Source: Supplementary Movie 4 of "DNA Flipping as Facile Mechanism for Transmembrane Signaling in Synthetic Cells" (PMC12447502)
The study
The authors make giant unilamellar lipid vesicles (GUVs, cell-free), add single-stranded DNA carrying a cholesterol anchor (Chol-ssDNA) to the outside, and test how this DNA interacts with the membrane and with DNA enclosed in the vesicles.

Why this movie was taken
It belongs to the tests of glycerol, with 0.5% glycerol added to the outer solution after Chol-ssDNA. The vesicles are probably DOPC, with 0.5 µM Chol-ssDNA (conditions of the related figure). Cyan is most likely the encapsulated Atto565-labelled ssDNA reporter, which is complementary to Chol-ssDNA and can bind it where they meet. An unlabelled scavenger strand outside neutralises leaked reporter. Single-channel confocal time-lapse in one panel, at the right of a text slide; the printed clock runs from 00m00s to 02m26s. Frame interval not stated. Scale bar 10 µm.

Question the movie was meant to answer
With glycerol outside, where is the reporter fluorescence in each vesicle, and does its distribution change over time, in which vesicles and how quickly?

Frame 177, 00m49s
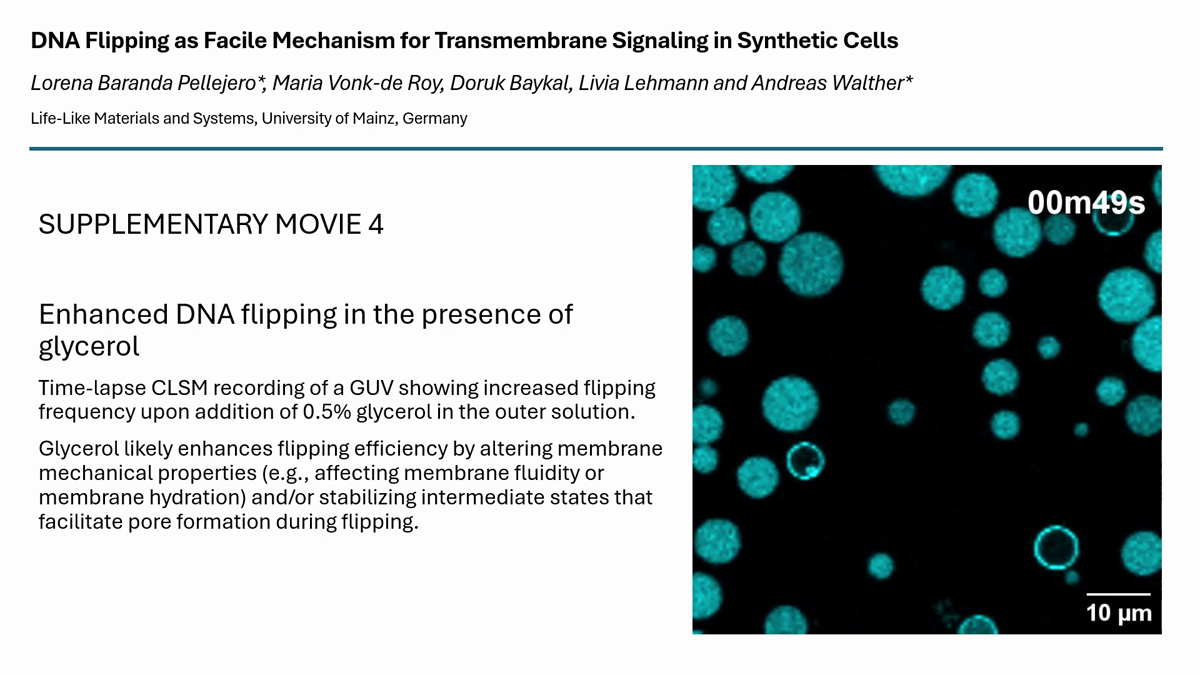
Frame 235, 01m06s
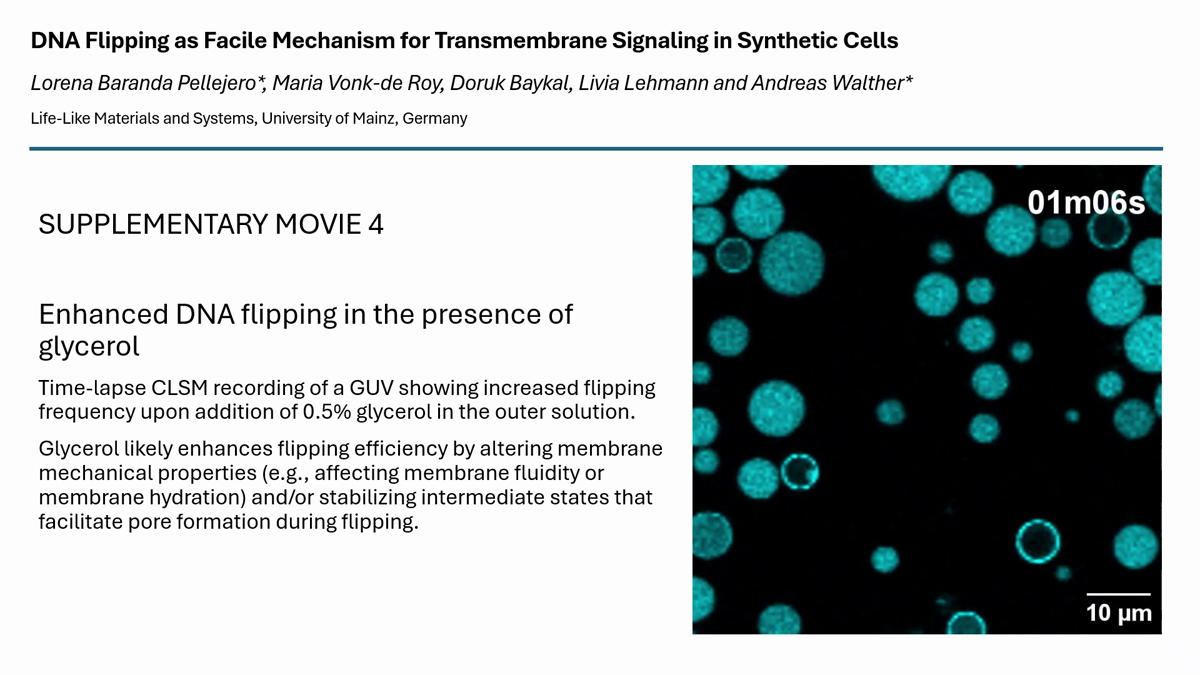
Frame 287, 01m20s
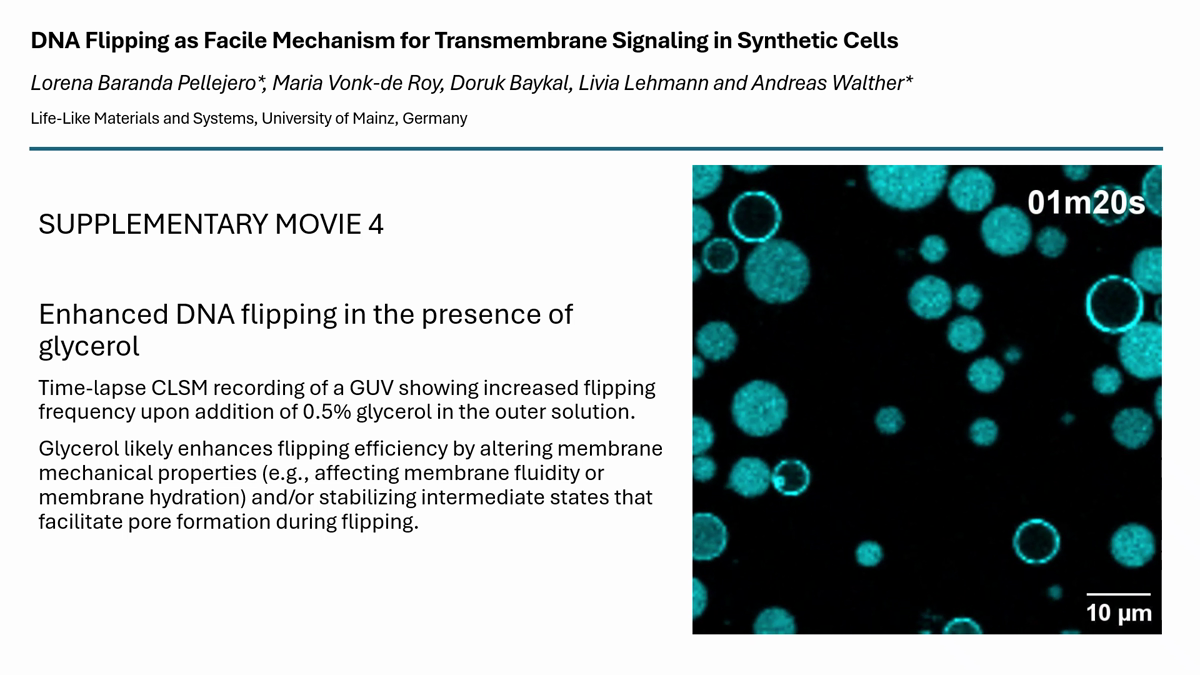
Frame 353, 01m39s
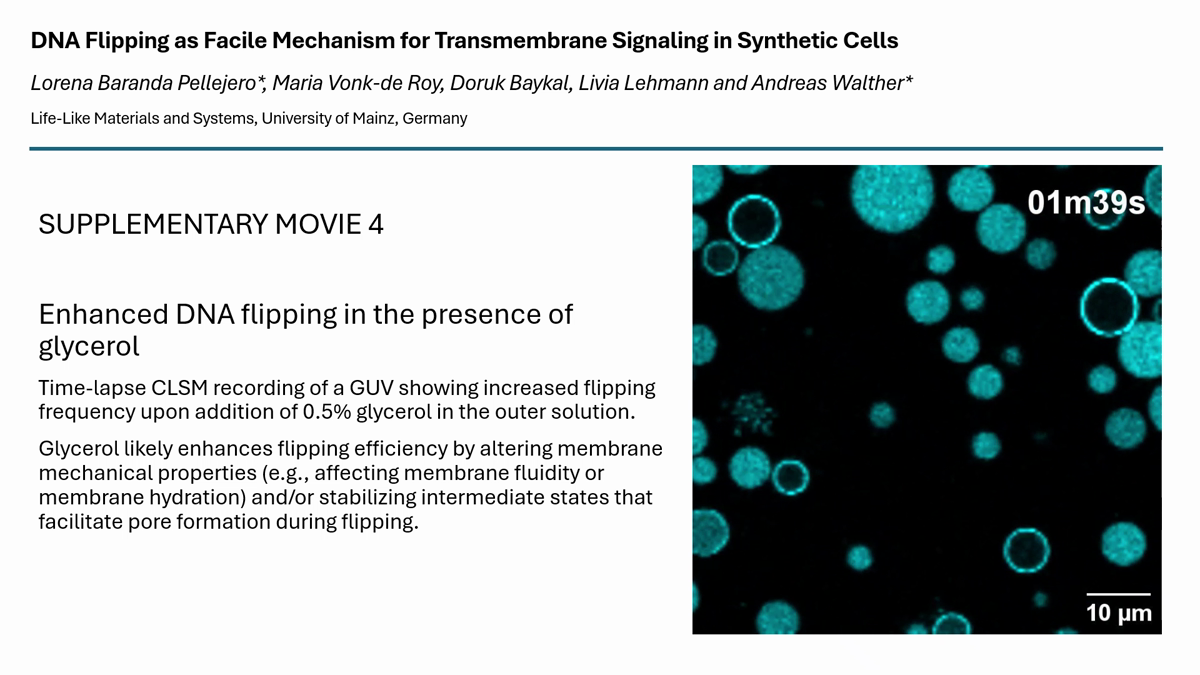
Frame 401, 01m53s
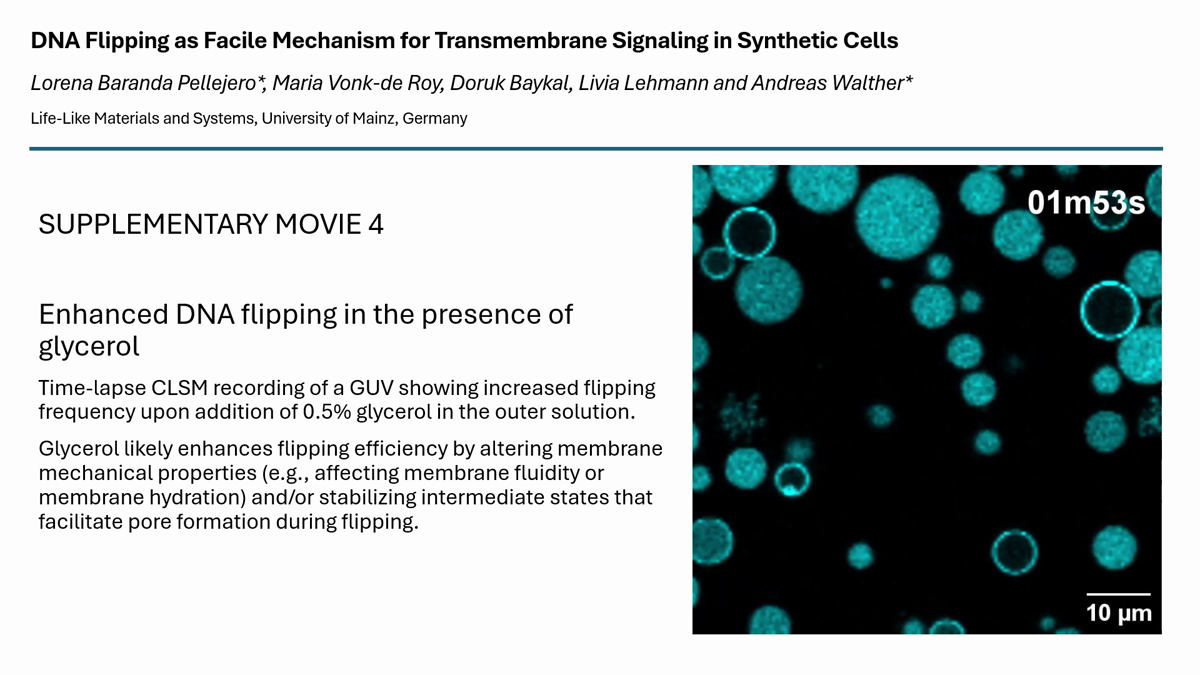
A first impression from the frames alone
Partial switching that stops: a rim coexists with a still bright lumen for over a minute. Frames: from about 50 s the lower-left vesicle falls to roughly 60% of its lumen signal, gains a slight rim, then stays there to the end. The small upper-left vesicle switches over more than ten seconds and the bottom-edge one is slow too, while three others empty in 2–3 s. Established: free reporter would reach any open capture strand quickly, so a stable mixture implies that the exposed capture strands are used up. Inference: each opening delivers a finite dose of Chol-ssDNA and closes. Fast switchers receive more strands than reporters, and stalled ones fewer. The final lumen level would then read out pore lifetime or flux, making the response graded per event and not all-or-none.

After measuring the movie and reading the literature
One vesicle takes up DNA only partway
In 1 of 5 measured switching vesicles, the capture of internal fluorescent DNA onto the membrane slowed almost to a halt with about 60% still free inside, while a same-size neighbour switched almost completely within about two seconds.

What cannot be tested here comes first: pore state, outer DNA density on this vesicle, exchange between free and bound reporter, and whether a second step follows later. The cause of the stall is therefore inference.

These vesicles carry a fluorescent DNA reporter. When cholesterol-anchored DNA crosses to the inner membrane face it captures the reporter, and a filled disc becomes a ring. In 1 of 5 measured switching vesicles this nearly stops partway. The lower-left vesicle is steady until 53 s, loses reporter with a time constant of about 8 s, and levels off near 62% of its corrected start. A single decay to zero fits ten times worse. Neighbours lose about 6-7% from 45 s to the end, and its radius is stable, so bleaching or focus is not the cause. The lower-right vesicle, almost the same size, falls to 9% with a time constant below 1 s, so the measurement detects complete switching.

Three results narrow the claim. The late lumen slope is slightly steeper than in neighbours, and rim excess rises another 13% after 75 s, so delivery was throttled rather than plainly finished. Of the two comparators, the upper-left vesicle ends as low as the large full switcher, and the bottom one is cut by the frame edge, leaving its residual undecided. In the other movies, 0 of 4 shows an arrest; Movie 2 has one rimmed vesicle with half its lumen signal left, still declining.

That fewer strands entered than there were reporters is the likeliest reading: rim gain tracks lumen loss at a constant ratio. It is about 72% of the ratio in the full switcher, so some reporter is unaccounted for. The captured density, about 300 strands/µm2 under the stated 1 µM reporter, lies below the 1807/µm2 the authors calculate for larger vesicles; an exhausted outer pool is thus less attractive, not excluded. Pore closure is only one option, and the authors find most flipped vesicles still permeable to dithionite. Scavenger entry or minor leakage also remain. A graded response in general is not shown.

The source calls flipping concerted and typically complete, yet its Methods admit partially depleted vesicles and set a twofold rim/lumen threshold, below which this one apparently falls. Fig 5d seems to contain an unlabelled example; Fig S7 normalises its curves. Fig 2c was not opened. Self-limiting, asymmetry-driven pores that span graded to all-or-none outcomes are known for peptides (PMC12415194). What remains is one quantified time course of a known kind, and a caution about all-or-none scoring.

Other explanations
1. Slow flipping that would finish later (about 25%, a form of partial delivery): late lumen slope and rising rim favour it; the paper's slowest event takes 200-300 s (Fig S7). Against: clear break in rate near 75 s.
2. Low outer Chol-ssDNA on this vesicle, leaflets equilibrated early (about 15%): not measured.
3. Scavenger entered and blocked part of the reporter (about 8%): gives a stable rim plus bright lumen. Against: 390 and 960 Da dyes do not leak in the paper; 0.3 µM scavenger outside against about 0.6 µM reporter left.
4. Leakage with outer-leaflet binding as main cause (about 7%): scavenger should prevent it and rim gain covers about 70% of the loss; a minor leak is compatible with the missing part.
5. Focus, bleaching, overlap or nested compartment (about 3%): radius stable, neighbours steady, matched ring core 14, no inner outline seen.
Remaining about 7%: other or unknown.

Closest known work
Nearest: PMC12447502 (source, opened) reports partial depletion as a minority outcome. What is left as new is one time course with a near-arrest and its fraction.
PMC12415194 (passages opened): peptide pores driven by leaflet asymmetry relieve the stress and close; pore size and lifetime set graded or all-or-none outcome. Same logic as the first reader's inference; differs in peptides and dye leakage in bulk vesicles, not DNA capture in single giant vesicles.
PMC9415903 (passages opened): confocal kinetics of peptide entry; no arrested partial state in the passages seen.
PMC6013447 (search listing only): DNA toroidal pore scrambling lipids; different observable.

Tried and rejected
Threshold segmentation lost rings and merged touching vesicles, so circle fits were used for the main pair. The track of the small ring present at frame 1 jumped to a neighbour and was discarded. Late rim loss and core rise in the full switcher (rim excess 927 to 605; core 14 to 24) could be reverse flipping, but focus drift and bleaching are likelier, since small vesicles also shrink and dim; the paper sees flipped DNA persist for 24 h. Late rim comparison was avoided for that reason, though it would bring the two vesicles to the same ratio (about 31-32). The Movie 2 reference patch was unreliable, so no bleaching correction was made there. A dose distribution was not possible with so few events.

